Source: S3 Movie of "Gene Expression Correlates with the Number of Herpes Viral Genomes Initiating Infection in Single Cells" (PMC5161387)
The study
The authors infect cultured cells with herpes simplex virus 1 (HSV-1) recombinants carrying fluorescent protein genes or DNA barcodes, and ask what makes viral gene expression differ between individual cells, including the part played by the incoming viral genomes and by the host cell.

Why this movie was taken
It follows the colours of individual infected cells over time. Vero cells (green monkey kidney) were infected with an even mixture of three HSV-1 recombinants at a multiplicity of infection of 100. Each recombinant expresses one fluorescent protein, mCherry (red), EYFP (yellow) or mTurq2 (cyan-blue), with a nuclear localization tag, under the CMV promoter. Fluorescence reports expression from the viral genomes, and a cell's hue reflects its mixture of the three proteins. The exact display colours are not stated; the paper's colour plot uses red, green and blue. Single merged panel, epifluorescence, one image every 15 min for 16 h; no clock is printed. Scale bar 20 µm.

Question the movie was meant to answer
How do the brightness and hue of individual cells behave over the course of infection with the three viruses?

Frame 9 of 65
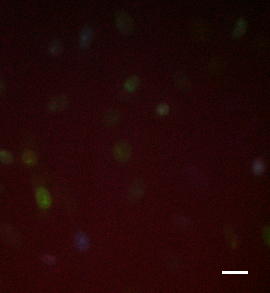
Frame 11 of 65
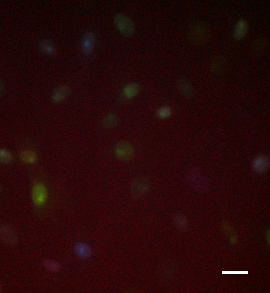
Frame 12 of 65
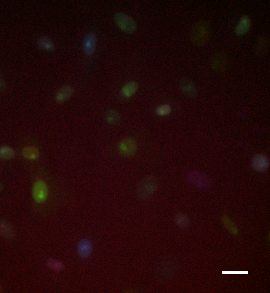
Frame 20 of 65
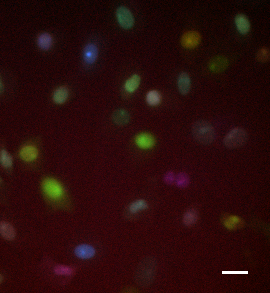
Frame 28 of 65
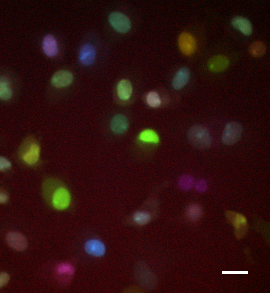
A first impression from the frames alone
A dark cell seems to gain all its visible reporter from a neighbour, equalising their colours. Frames: an expressing compact nucleus flattens, moves and dims while reporter appears in a large, previously dark neighbour; the two nuclei then lie side by side and match in hue to the end. Knowledge: HSV-1 fusion is rare and depends on viral glycoproteins, normally abundant only later in infection. Inference: this is probable fusion at an unexpectedly early time (about 3.5-4.25 h of imaging), possibly from glycoprotein delivered by the many incoming virions ('fusion from without') or from a syncytial variant. It also implies that hue can misreport a nucleus's own genomes. A temporary bridge, or overlap of a migrating cell with a late starter, remains possible.

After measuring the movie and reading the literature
Two infected cells appear to fuse, sharing reporter
In one pair of cells, a glowing nucleus lost about a third of its reporter signal within 30 minutes while a dark neighbour's nucleus lit up in the same hue, and the two nuclei then stayed side by side for 12 hours, which is best explained by the two cells merging.

Herpes simplex virus carries proteins that fuse membranes, yet ordinary strains rarely merge cultured cells. One pair of Vero cells in this three-colour movie appears to merge, and the reporters allow the event to be weighed. It is a single event: one pair in one of three movies. Membrane merger cannot be tested directly, because there is no membrane or cytoplasm marker.

Until frame 15 one nucleus brightens steadily while a nucleus about 50 µm away is dark; faint perinuclear speckle shows its cell was there. In the next 15-min step the bright nucleus spreads and dims and the dark one appears. By frame 17 the donor is about 42% below its own trend in green and the recipient has gained as much: the total is within 2% of the forecast in green and 6-10% low in blue with 15-17 px apertures. The recipient's share rises 0.03, 0.27, 0.45, 0.53 and then levels near one half. The nuclei approach to 31 px, stay together for 12 h, and their hues are the second closest of 190 pairs. None of 18 tracked control nuclei lost 20% or more over two frames; the worst lost 7%, against 35% for the donor.

Several measurements limit this. If the display is gamma-encoded, green and blue totals fall by half rather than being conserved. A smaller aperture leaves blue and red 18-20% low. Red is conserved only with a sloped background; with a ring background it rises. Green exceeds the forecast by about 20% at frame 20, so later signal may include the recipient's own. The glow between the nuclei is barely above that outside them, so a shared cytoplasm is not proven.

A bridge could carry protein but does not explain the paired nuclei. A late starter beside a dipping neighbour needs several coincidences. Fusion is the best reading, at about 0.85.

The cause is untested. Drug-induced fusion of strain 17-infected Vero cells needs more than 4 h; this event spans 3.5-4.75 h of filming, but the start of filming relative to infection is not given. Fusion from without and fusion on entry are documented for other strains or mutants.

The source paper does not mention fusion in the passages read and says that no late-starting cells were seen with three colours. This recipient would look like one. Nothing here disturbs its conclusion: in one pair, a nucleus probably took its first colour from a neighbour. HSV fusion is known; what is left as new is one drug-free event, measured in both partners.

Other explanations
Temporary bridge or nanotube (0.08): could carry reporter; does not predict that nuclei come together and stay paired, but cannot be excluded because the halo test is inconclusive.
Independent late onset in the recipient with a donor dip (0.04): needs matching timing, amount and hue; 0 of 18 controls dip comparably. Hue alone is weak evidence, since another grey nucleus is also close to the donor (distance 0.033 against 0.019 for the pair). A gamma-encoded display would weaken the amount match.
Overlap or focus (0.02): nuclei are 55 px apart when the recipient appears.
Failed division (0.01): nuclei start 66 px apart, one dark; a real division with daughters coming back together, in S2, looks different.
Edge clipping or lamp change (below 0.01): the donor moves away from the edge, and frame means do not jump.

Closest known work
Nearest: PMC5962101 (opened): says cell fusion rarely occurs in HSV-1 infection; strain 17-infected Vero cells fuse under salubrinal, with none if the drug is removed before 4 h. Same strain background and cell line. Left as new: one drug-free event followed live, with reporter loss and gain measured in both partners.
PMC12499918 (opened): gK mutants form syncytia on entry in Vero cells with DNA replication blocked; high MOI causes little of this otherwise. Differs in mutant virus and nuclear counts.
PMC10892784 (opened): fusion from without by strain ANG, through gB changes; weighs against it as the default cause here.
PMC5671993 (opened by keyword): same laboratory; OK11 derives from strain 17+; no cell-cell fusion in the passages returned.
PMC4431828 (abstract only): proteins pass from varicella-zoster virus-infected cells into axons.
PMC5161387: source, opened.

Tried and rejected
Watershed tracking of all nuclei: too noisy (scale bar, edges, merged objects). First control tracker: several seeds jumped and 'mag' merged with 'pinkS'; rerun with 18 of 18 reliable. Halo as proof of shared cytoplasm: dropped, as midpoint and outside signals are similar. Bright patch in the recipient nucleus at first appearance: nucleolus or viral replication compartment, not separable. Merging nuclei in S2: daughters of a division at frames 66-72. My earlier statement that totals agree within 6% is narrowed: it held for one aperture, two colours and a linear display.

